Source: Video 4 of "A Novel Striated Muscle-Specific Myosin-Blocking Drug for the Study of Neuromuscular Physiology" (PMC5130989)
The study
The authors dissect diaphragms from adult and embryonic mice, stimulate the phrenic nerve at different frequencies, and measure muscle action potentials, shortening and calcium. In many experiments they use a myosin inhibitor, BHC, to stop movement.

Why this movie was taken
It looks at calcium and movement together in normal embryonic muscle, so BHC was not added and the tissue is free to move. Wild-type E15.5 diaphragm from CAGGS-GCaMP3 mice, ex vivo. GCaMP3 is a calcium sensor, brighter when cytosolic calcium rises; fluorescence is shown in grey. Four panels side by side, left to right: tonic nerve stimulation at 1, 5, 10 and 20 Hz (labels in the frames). Stimulation lasts 30 s; the movie also includes time before it. An orange clock in seconds is at top right of the 20 Hz panel, but is hard to read here. The exact stimulation start and the scale are not given; no structures are labelled. Whether all panels show the same diaphragm is not stated.

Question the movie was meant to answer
How do calcium fluorescence and muscle shortening behave before and during nerve stimulation, and does this depend on frequency?

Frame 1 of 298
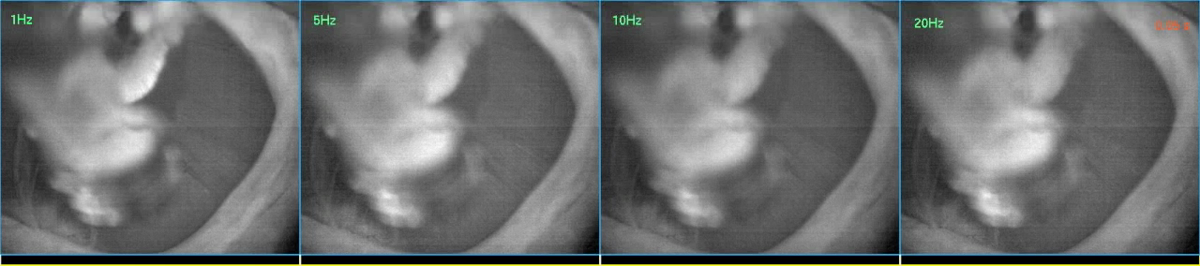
The system is an embryonic nerve-muscle unit: the E15.5 diaphragm, a thin sheet of young myotubes that occupies most of the smooth, dim area inside the curved outer rim (probably rib cage and body wall). Toward the midline the sheet gives way to a slightly darker strip, probably central tendon, in front of thicker, brighter tissue. Motor axons of the phrenic nerve supply it. From other work, each nerve impulse releases acetylcholine, which opens receptors on the myotube and triggers a muscle action potential. That in turn makes the sarcoplasmic reticulum release calcium, which lets myosin pull on actin until pumps take the calcium back up. At this age synapses and calcium handling are still immature, so how well the muscle follows faster trains is a real question. With myosin left active, both steps can be watched together: GCaMP3 reports calcium, tissue displacement reports shortening.

The muscle now appears to be at rest. Its GCaMP3 signal is low and even, with no bright band or patch that would mark active fibres, and the sheet looks alike in all four panels, as expected before stimulation. The near-identical anatomy suggests one diaphragm was tested repeatedly. The intense midline signal is probably thick, out-of-focus tissue expressing the sensor, so its brightness alone does not indicate high calcium.

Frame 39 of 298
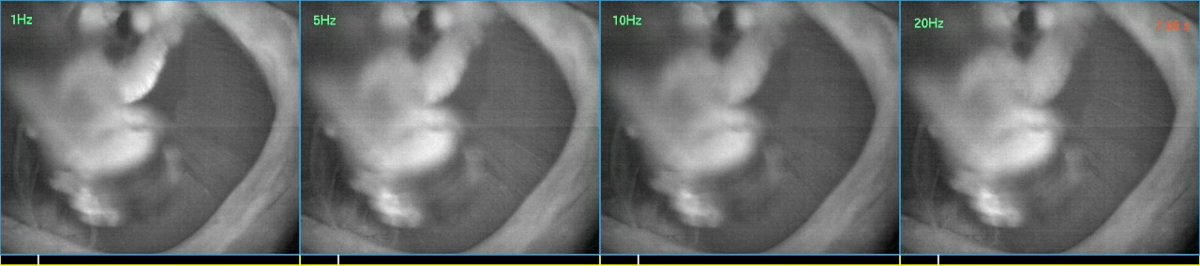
Small groups of embryonic myotubes are firing on their own while the rest of the sheet stays quiet. In the 20 Hz preparation, one bundle of parallel fibres briefly brightens along its length, from its tendon end to the rim, and fades over about a second. About a second after that bundle lights up, a fainter streak appears in the upper sector of the same recording, and similar streaks follow in the upper sector of the 5 Hz and then, weakly, the 10 Hz preparation. GCaMP3 is thus reporting brief calcium rises, probably triggered by muscle action potentials, since whole fibres light up rather than local spots.

Stimulation has probably not begun, because driving the phrenic nerve should recruit much more of the muscle. Spontaneous firing of a motor axon, exciting its own motor unit, fits best, but activity arising in the myotubes and spreading through gap junctions is possible. The upper-sector discharges fall within about a second of each other on the clock although the recordings appear to be separate trials, so a shared trigger in the recording routine cannot be excluded. The upper discharges barely tug the tissue at the midline, as expected when so few fibres pull. The resting state I described is therefore only intermittently quiet.

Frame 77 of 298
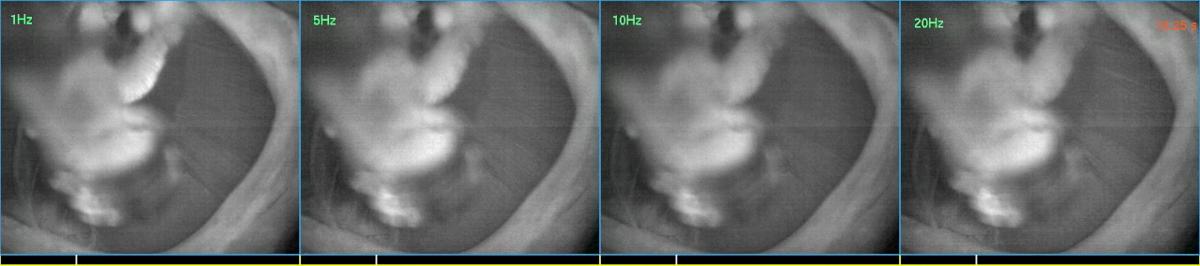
The muscle stays mostly at rest through this interval, and then the 20 Hz train appears to reach it at the very end. For most of the time the sheets are dark and still, apart from one thin fibre group in the lower sector of the 10 Hz recording that fires and fades within about a second. Because GCaMP3 returns to its low baseline between events, these young fibres can evidently clear calcium after a discharge.

This firing is sparse and out of step, as expected if single axons or fibres reach threshold independently. If the diaphragm has been dissected free of the spinal cord, a central breathing rhythm cannot be driving it. Spontaneous acetylcholine release or firing in cut axons is more likely.

The last frame is different. In the 20 Hz recording a faint calcium rise spans the whole muscle, with a few thin fibres in the upper sector standing out above it, and the tissue near the midline begins to shift toward the rim. Such breadth points to the phrenic nerve rather than another isolated discharge, so the first impulse of this train has probably just arrived, late enough in the frame for only a small rise. The other three sheets remain at rest.

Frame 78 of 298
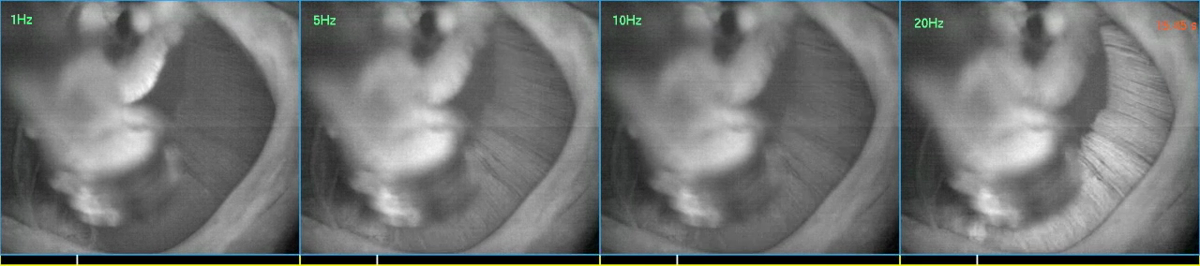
Nerve stimulation is now unmistakable, recruiting nearly the whole visible muscle sheet at once. Within one frame at 20 Hz, myotubes in every sector raise cytosolic calcium along their length, far beyond the scattered earlier discharges. Such synchrony fits a phrenic volley triggering action potentials in many motor units, followed by sarcoplasmic reticulum release. The GCaMP3 rise is much smaller at 5 and 10 Hz, where it has only begun, and absent at 1 Hz. A first impulse should act alike at any rate. The 20 Hz muscle was already responding one frame (0.2 s) earlier, so its lead combines an earlier start with several closely spaced impulses that have probably summed.

The active fibres end sharply at a dark, unresponsive zone, probably the central tendon. At 20 Hz, that boundary lies nearer the stationary rim than in the other recordings, and dark creases appear between fibre bundles, so the myotubes are shortening and pulling the tendon outward. In the lateral sector they have already lost roughly a fifth of their resting length.

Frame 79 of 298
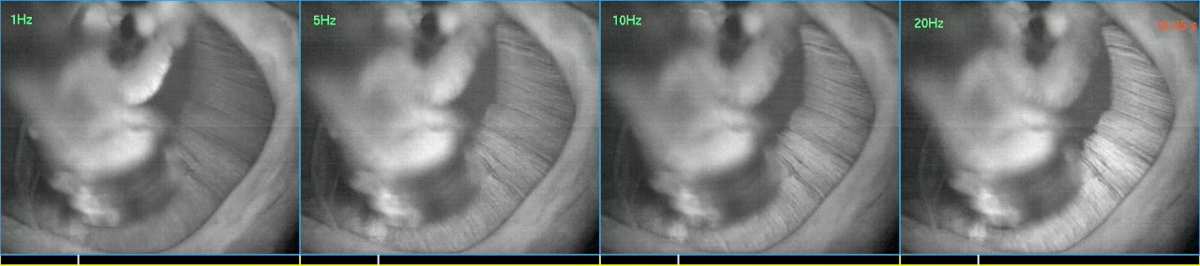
Phrenic stimulation is now driving the whole muscle sheet at every frequency, and the 10 Hz muscle has joined the 20 Hz one in contracting strongly. GCaMP3 jumps along nearly all its myotubes within one frame. Their tendon ends move outward toward a rim that holds its position, and dark creases open between bundles, so the fibres are shortening against a fixed costal attachment. Calcium and movement rise too close together here to show which leads.

The 5 Hz sheet brightens less, and the 1 Hz sheet least, with only slight displacement. Because 1 Hz does respond across the sheet, a single impulse probably recruits most fibres; the larger responses then reflect calcium from successive impulses adding up before pumps clear it. The 20 Hz signal gains little more, suggesting it nears a plateau in calcium or sensor response. The contrast I noted one frame ago was thus partly a matter of response timing, though the frequency ranking persists.

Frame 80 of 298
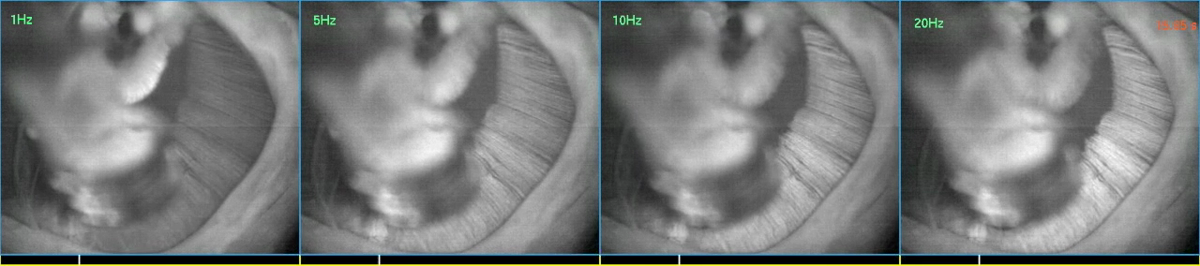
The embryonic muscle now shows why impulse spacing matters: at 1 Hz its calcium is already falling, while at 5 Hz it is still building. GCaMP3 dims across the 1 Hz sheet toward its resting level, as expected if one impulse released a brief pulse of calcium that pumps, chiefly SERCA, are returning to the sarcoplasmic reticulum. The 5 Hz myotubes instead brighten clearly from tendon to rim, probably because another impulse arrived before the first calcium rise had cleared.

The 10 Hz muscle gains calcium signal too, and its tendon edge creeps further toward the rim, taking the lateral fibres from roughly 18% to 22% shorter than at rest; both steps are still building, only more slowly than in the previous frame. At 20 Hz, brightness and length change less, with fibres close to 30% shortened, which supports the plateau suggested earlier; sensor saturation could contribute. The opposite courses at 1 and 5 Hz strengthen the summation explanation, although GCaMP3's own slow decay probably makes calcium seem to clear later than it does.

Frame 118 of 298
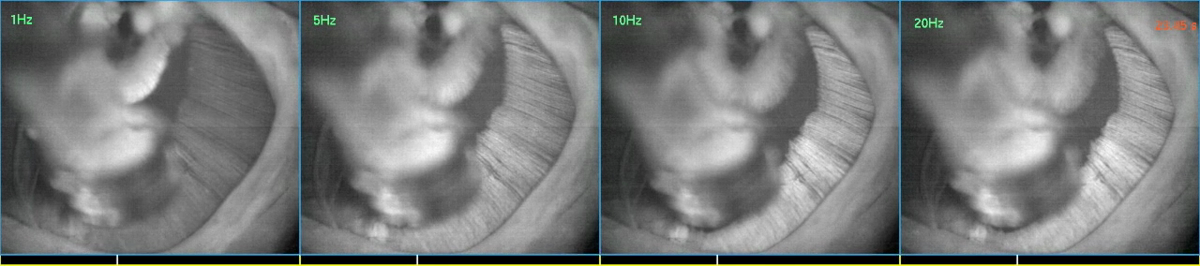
The embryonic muscle has settled into a sustained contraction at 5, 10 and 20 Hz, while at 1 Hz it keeps relaxing between impulses. Under 10 Hz stimulation, the tendon ends creep further toward the stationary rim, then nearly stop, leaving the lateral fibres a little over a third shorter than at rest. GCaMP3 rises early in the interval and then stays high, so calcium release and reuptake have probably come close to balance. Shortening takes somewhat longer to level off, perhaps because cross-bridges must keep cycling to stretch the tendon and other elastic tissue.

The 10 Hz sheet now matches the 20 Hz one in length, which supports a mechanical plateau. The 20 Hz calcium signal peaked within the first two seconds and has since lost a little under a tenth of its rise, but its shortening persists, giving no clear sign of mechanical fatigue. The 5 Hz muscle stays bright but shortens less, by about a fifth, and its tendon ends are still creeping outward. At 1 Hz, faint rises fall back close to baseline about once a second with little lasting displacement, fitting separate twitches rather than summation.

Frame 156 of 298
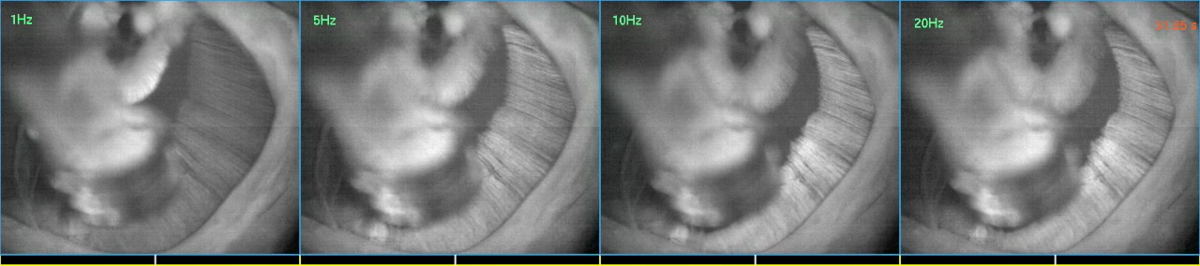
The embryonic muscle now holds a nearly constant length at the higher frequencies, while the 1 Hz muscle keeps completing separate twitches. At 1 Hz, GCaMP3 rises faintly across the sheet about once a second and falls most of the way back each time. With each peak the tendon edge shifts slightly toward the rim, then returns as the signal dims. Each impulse therefore probably still recruits the sheet and produces a small shortening, with enough time for most calcium reuptake and cross-bridge detachment before the next.

At 5, 10 and 20 Hz, myotubes stay bright and their tendon ends hold or creep only slightly outward, so shortening remains graded from 5 to 10 Hz, about a quarter against more than a third of resting length, with no lasting gain at 20 Hz. The 20 Hz calcium signal has dimmed to about four fifths of its peak rise, leaving the 10 Hz muscle about as bright. It is also beginning to flicker: patches in different sectors dim and recover independently, most clearly in the lower and lateral sectors. Such local flicker hints that groups of fibres are missing some impulses, since a uniform weakening of calcium release should be smooth. Enough calcium probably remains to keep the cross-bridges active.

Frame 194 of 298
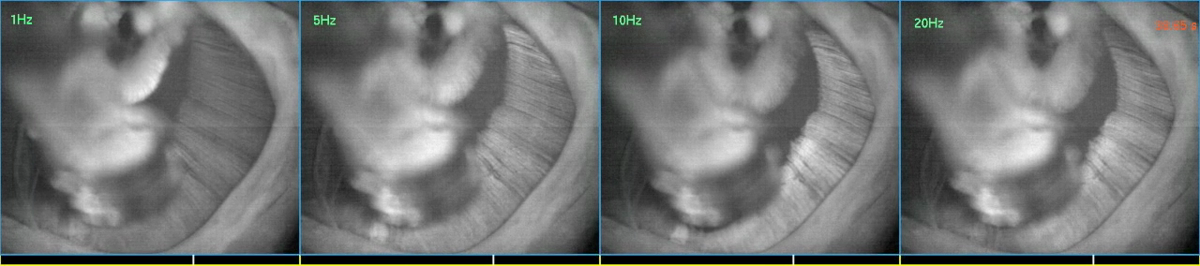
The 20 Hz muscle is now failing piecemeal while its overall shortening holds. GCaMP3 fades across the sheet to roughly 60% of its peak rise, but not smoothly: bundles in one sector lose signal for about one to a few seconds and then partly recover, while neighbouring sectors keep their own, unrelated timing. The dropouts grow larger and longer as the train goes on. Midline tissue keeps its brightness, so bleaching is an unlikely sole cause of the sag. Independent dropout and recovery of fibre groups fits intermittent transmission, with some motor axons or their terminals missing runs of impulses. A gradual loss of calcium released per impulse may underlie the smoother part of the fade, which these frames cannot assign to nerve or muscle.

The tendon ends stay drawn toward the rim, slipping back only slightly, probably because the fibres still active carry those that fall silent and the remaining calcium still activates enough cross-bridges. Low restoring force might also help hold the length. The 10 Hz muscle is now the brightest, so faster stimulation no longer yields more calcium, but it too is starting to flicker locally. The 5 Hz signal sags without flickering and its shortening barely changes. At 1 Hz, faint sheet-wide rises still come and go.

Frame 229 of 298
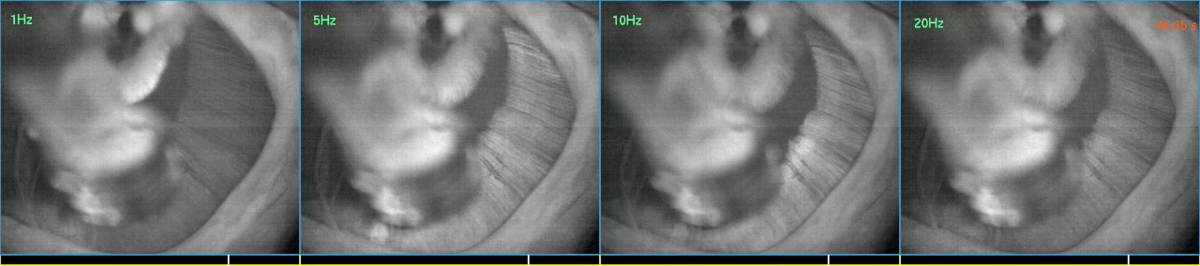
At 20 Hz the embryonic muscle can no longer hold its contraction: its calcium keeps falling, and its fibres are now relengthening. Early in the interval whole sectors drop out, a few recover once more, and then nearly all settle at a low, steady signal, about a quarter to a third of the peak rise, darker than at 5 and 10 Hz. As large sectors go dark, the tendon edge slips back toward the midline, and the lateral fibres go from about a third to under a quarter shortened. Calcium had been falling since soon after onset, so cross-bridge activation, and the bundles still firing, probably held length until this reserve ran out.

Stimulation has not ended, because the 5 Hz muscle stays bright and shortened. The 10 Hz muscle, however, is now following the 20 Hz one: its sectors drop out and recover out of step, its signal falls to a little under 60% of its peak rise, yet its shortening is almost fully held. Even at 5 Hz a single upper bundle dims late and partly recovers. The immature system thus sustains 5 Hz best, with failure coming earlier as the rate rises. Sector-by-sector dropout favours missed impulses in motor axons or at their synapses. Reduced sarcoplasmic reticulum release could add to it, and calcium imaging alone cannot separate the two.

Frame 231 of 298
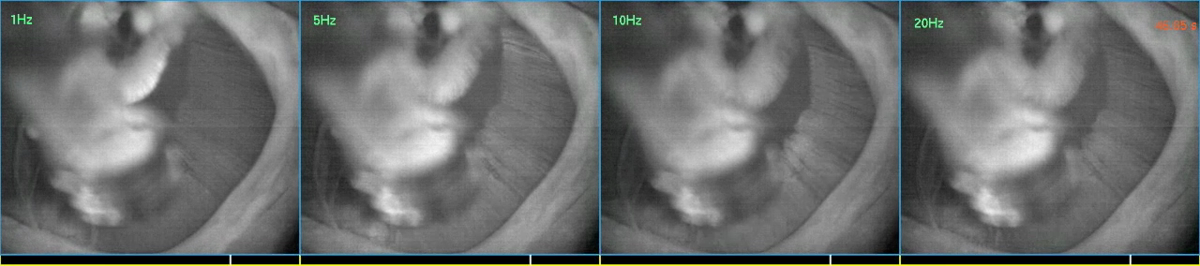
The driven muscle is now switching off: the phrenic train has evidently ended, and the 5, 10 and 20 Hz sheets lose calcium together. The roughly 150 frames since onset, at the clock's 0.2 s per frame, fit the 30 s stimulus. With no new impulses to sustain release, pumps, mainly SERCA, can clear the cytosol, and GCaMP3 loses more than half of its remaining elevation over two frames, far faster than the earlier 20 Hz sag.

Shortening outlasts the calcium signal. The 5 and 10 Hz tendon ends move only partway back toward the midline and creases soften but remain, probably because calcium must leave troponin and cross-bridges detach before elastic tissue can re-stretch the fibres. A 10 Hz patch near the tendon stays brightest, but it loses about the same fraction of its signal as its neighbours, so it began higher rather than clearing more slowly. A few 5 Hz bundles near the upper rim lag slightly.

The 20 Hz sheet also falls further, so its nerve was probably still driving some release: the earlier decline was weakening, not complete failure. The 1 Hz sheet merely returns to its low baseline.

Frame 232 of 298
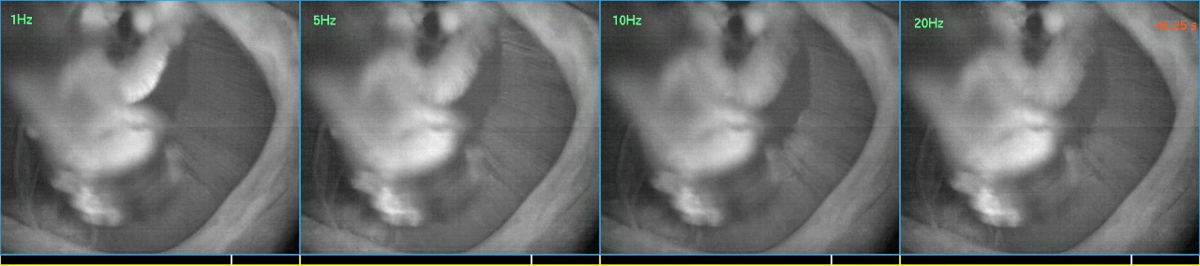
The myotubes keep clearing calcium after the train, but the muscle has barely lengthened further. Within 0.2 s, GCaMP3 falls again along the 5 and 10 Hz fibres, to about a quarter of the elevation they held at the end of the train. The bright 10 Hz patch beside the tendon fades in proportion with its neighbours, and the 5 Hz sheet keeps only a few brighter bundles near the upper rim, which are nearly in step with the rest by now. Reuptake therefore runs at much the same pace throughout the muscle, and the patch stood out because its signal started higher, possibly helped by bunching of shortened fibres. Nothing suggests a lasting local overload.

The 10 Hz tendon edge stays almost where it was, and its creases soften without disappearing. Cross-bridge detachment and weak elastic recoil probably now set the pace of relaxation. Because GCaMP3 itself decays slowly, true calcium may be lower than it looks, making this lag longer. The 20 Hz sheet, already dim, changes least of the three, and the 1 Hz sheet stays at baseline.

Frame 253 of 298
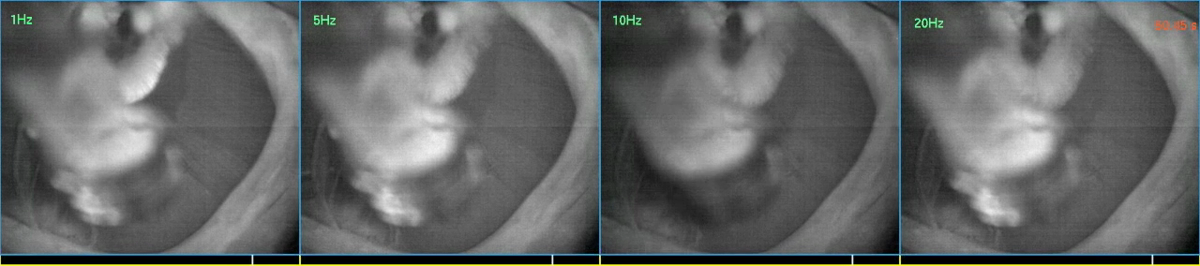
The embryonic muscle is clearing its calcium fully but recovering its length only in part. Within about three frames (roughly 0.6 s) GCaMP3 falls close to its resting level along the 5 and 10 Hz myotubes, the creases fanning from the 10 Hz tendon smooth out, and all the sheets become dim and even. The tendon edge then becomes hard to see because calcium no longer sets muscle apart from tendon, not because it has returned. It still lies nearer the rim than before the trains: lateral fibres remain about a tenth short after 5 Hz and about a fifth short after 10 and 20 Hz, drifting back only slowly, whereas after 1 Hz they are close to their starting length.

Calcium and length have therefore come apart. No raised calcium is visible, which argues against calcium overload or a calcium-driven contracture as the cause. More likely, once cross-bridges let go, the isolated sheet is slack and has little tension to stretch it out again, although slowly detaching cross-bridges could contribute. Low calcium does not show whether transmitter or calcium stores have recovered. No spontaneous bundle discharge is evident, though this quiet period is short. The late darkening of 10 Hz midline tissue is probably shading from an object, not calcium loss.

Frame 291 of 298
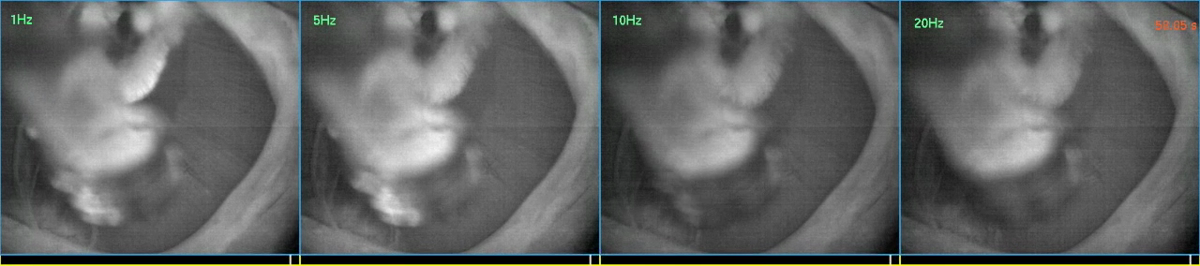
The diaphragm stays quiet in all four recordings except for one spontaneous discharge after the 1 Hz train. About 3 s before the last time shown here, by a clock now reading 58 s, two neighbouring bands of parallel 1 Hz myotubes raise their GCaMP3 signal from tendon to rim, then return to baseline within roughly a second. This time the fibres visibly pull: the midline tissue jerks toward the rim by about half as much as in the first nerve-evoked twitch and relaxes at once. Calcium in a modest share of the sheet is thus enough to move the tendon. The event resembles the pre-stimulus discharges, so a single motor unit or small fibre group probably fired. No such discharge is evident after 5, 10 or 20 Hz, but these events are too sparse to show that faster trains suppress them.

After the faster trains, especially 10 and 20 Hz, the tendon and midline tissue remain displaced toward the rim and creep back only very slowly, with calcium low, so the shortened state is being held passively or nearly so. Patches beside the midline darken in the 10 and 20 Hz recordings, below the level of the tissue around them and together with distant background, which fits shading by an object far better than falling calcium.

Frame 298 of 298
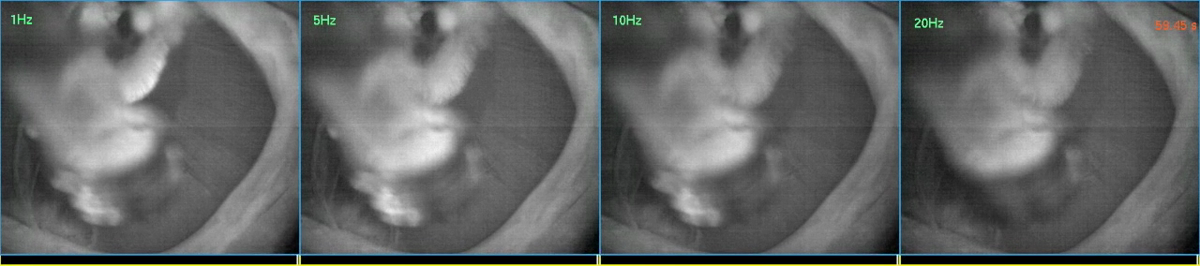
The muscle ends the movie at rest in its calcium but not fully in its length. Over the last 1.4 s of the clock, no myotube visibly fires and no tendon edge moves in any recording. Low GCaMP3 after every train means these young fibres clear calcium fully, even after the 20 Hz decline. Yet some 13 s after the trains ended, the tendon and midline tissue still sit closer to the rim after 5 Hz, and more so after 10 and 20 Hz, than they did at the start. A slack, isolated sheet without an opposing load probably cannot re-stretch itself quickly. Because every recording began with a similarly long muscle, the displacement is probably undone between trials, if this is one diaphragm.

The patch beside the midline in the 10 Hz recording brightens again within about 0.4 s while its 20 Hz counterpart stays dark, as expected when a shading object moves away; the muscle takes no part.

Across the movie, 1 Hz gave separate twitches, 5 Hz sustained partial shortening, and 10 Hz strong shortening that held while its calcium sagged and began to flicker between sectors. At 20 Hz the response started strongly, then sectors dropped out and recovered independently before the sheet dimmed and relengthened. That pattern points toward intermittent nerve-to-muscle transmission, though this imaging cannot prove the step that fails.

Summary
The E15.5 diaphragm is a sheet of young myotubes running from a fixed costal rim to the central tendon. Phrenic impulses probably trigger muscle action potentials and sarcoplasmic reticulum calcium release, which GCaMP3 reports; myosin then pulls the tendon toward the rim.

Before about 15 s, the sheet was dim apart from brief firing of a few fibre bundles. The 20 Hz sheet began to respond at frame 77 (about 15.2 s) and the others over the next two frames. At 1 Hz calcium fell most of the way back between impulses, giving about one small twitch per second. At 5 Hz it built up into sustained, partial shortening (about a quarter of resting length in the lateral sector), and at 10 Hz into strong shortening (more than a third). The 20 Hz muscle contracted fastest, but its calcium declined from about 17 s, flickered sector by sector from about 30 s, and the sheet began relengthening at about 40 s (near frame 200). The 10 Hz sheet began the same flicker later but kept its length.

The trains ended at frames 229–230 (about 45.7 s). Calcium neared baseline within about a second. Length did not: at the end (59 s) the 5, 10 and 20 Hz tendons still sat nearer the rim than at the start.

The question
The movie answers this clearly in kind, and partly in quantity. Before stimulation, calcium is low and the muscle is still, apart from sparse discharges with barely measurable movement (frames 1–76). During stimulation both rise across the sheet, and both depend on frequency: 1 Hz gives small, separate responses, 5 Hz sustained but partial shortening, and 10 Hz strong shortening (frames 77–156). Going to 20 Hz speeds onset but adds no lasting shortening, and its calcium fades well before its length (frames 87–229); by the end of the train it keeps about a quarter to a third of its peak calcium rise, against a little under 60% at 10 Hz and about 70–90% at 5 Hz. Single panels without a scale, stated trial order or calibrated calcium prevent statistics. GCaMP3's slow kinetics and possible saturation, and fibre bunching during shortening, limit comparisons of calcium amplitude.

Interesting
First, fatigue is patchy. At 20 Hz, and later at 10 Hz, groups of fibres drop out and recover for about one to a few seconds, each sector on its own timing, while the 5 Hz sheet hardly flickers. Length holds meanwhile, probably carried by the remaining fibres. I am confident of the dropouts; missed impulses in motor axons or synapses are the likeliest cause, but unproven. Recording muscle action potentials during the train, and stimulating the muscle directly after the fade, would help separate transmission failure from weak release.

Second, small bundles of parallel fibres fire before stimulation, and again after the 1 Hz train (frame 276), when they visibly tug the midline tissue. They could be spontaneously active motor units; I am sure of the events, less of their origin, and the near-coincident pre-stimulus discharges in three recordings could share a trigger. Tetrodotoxin, a nicotinic blocker and a gap-junction blocker should distinguish axonal, synaptic and myotube sources.

Third, the muscle stays partly shortened after 5, 10 and 20 Hz although calcium is back at baseline, by about a tenth after 5 Hz and a sixth to a fifth after the faster trains. I am confident of the displacement. Slack tissue lacking a restoring load is my best guess, with slow cross-bridge detachment as the alternative; adding BHC at that moment, or a light stretch, would tell them apart.

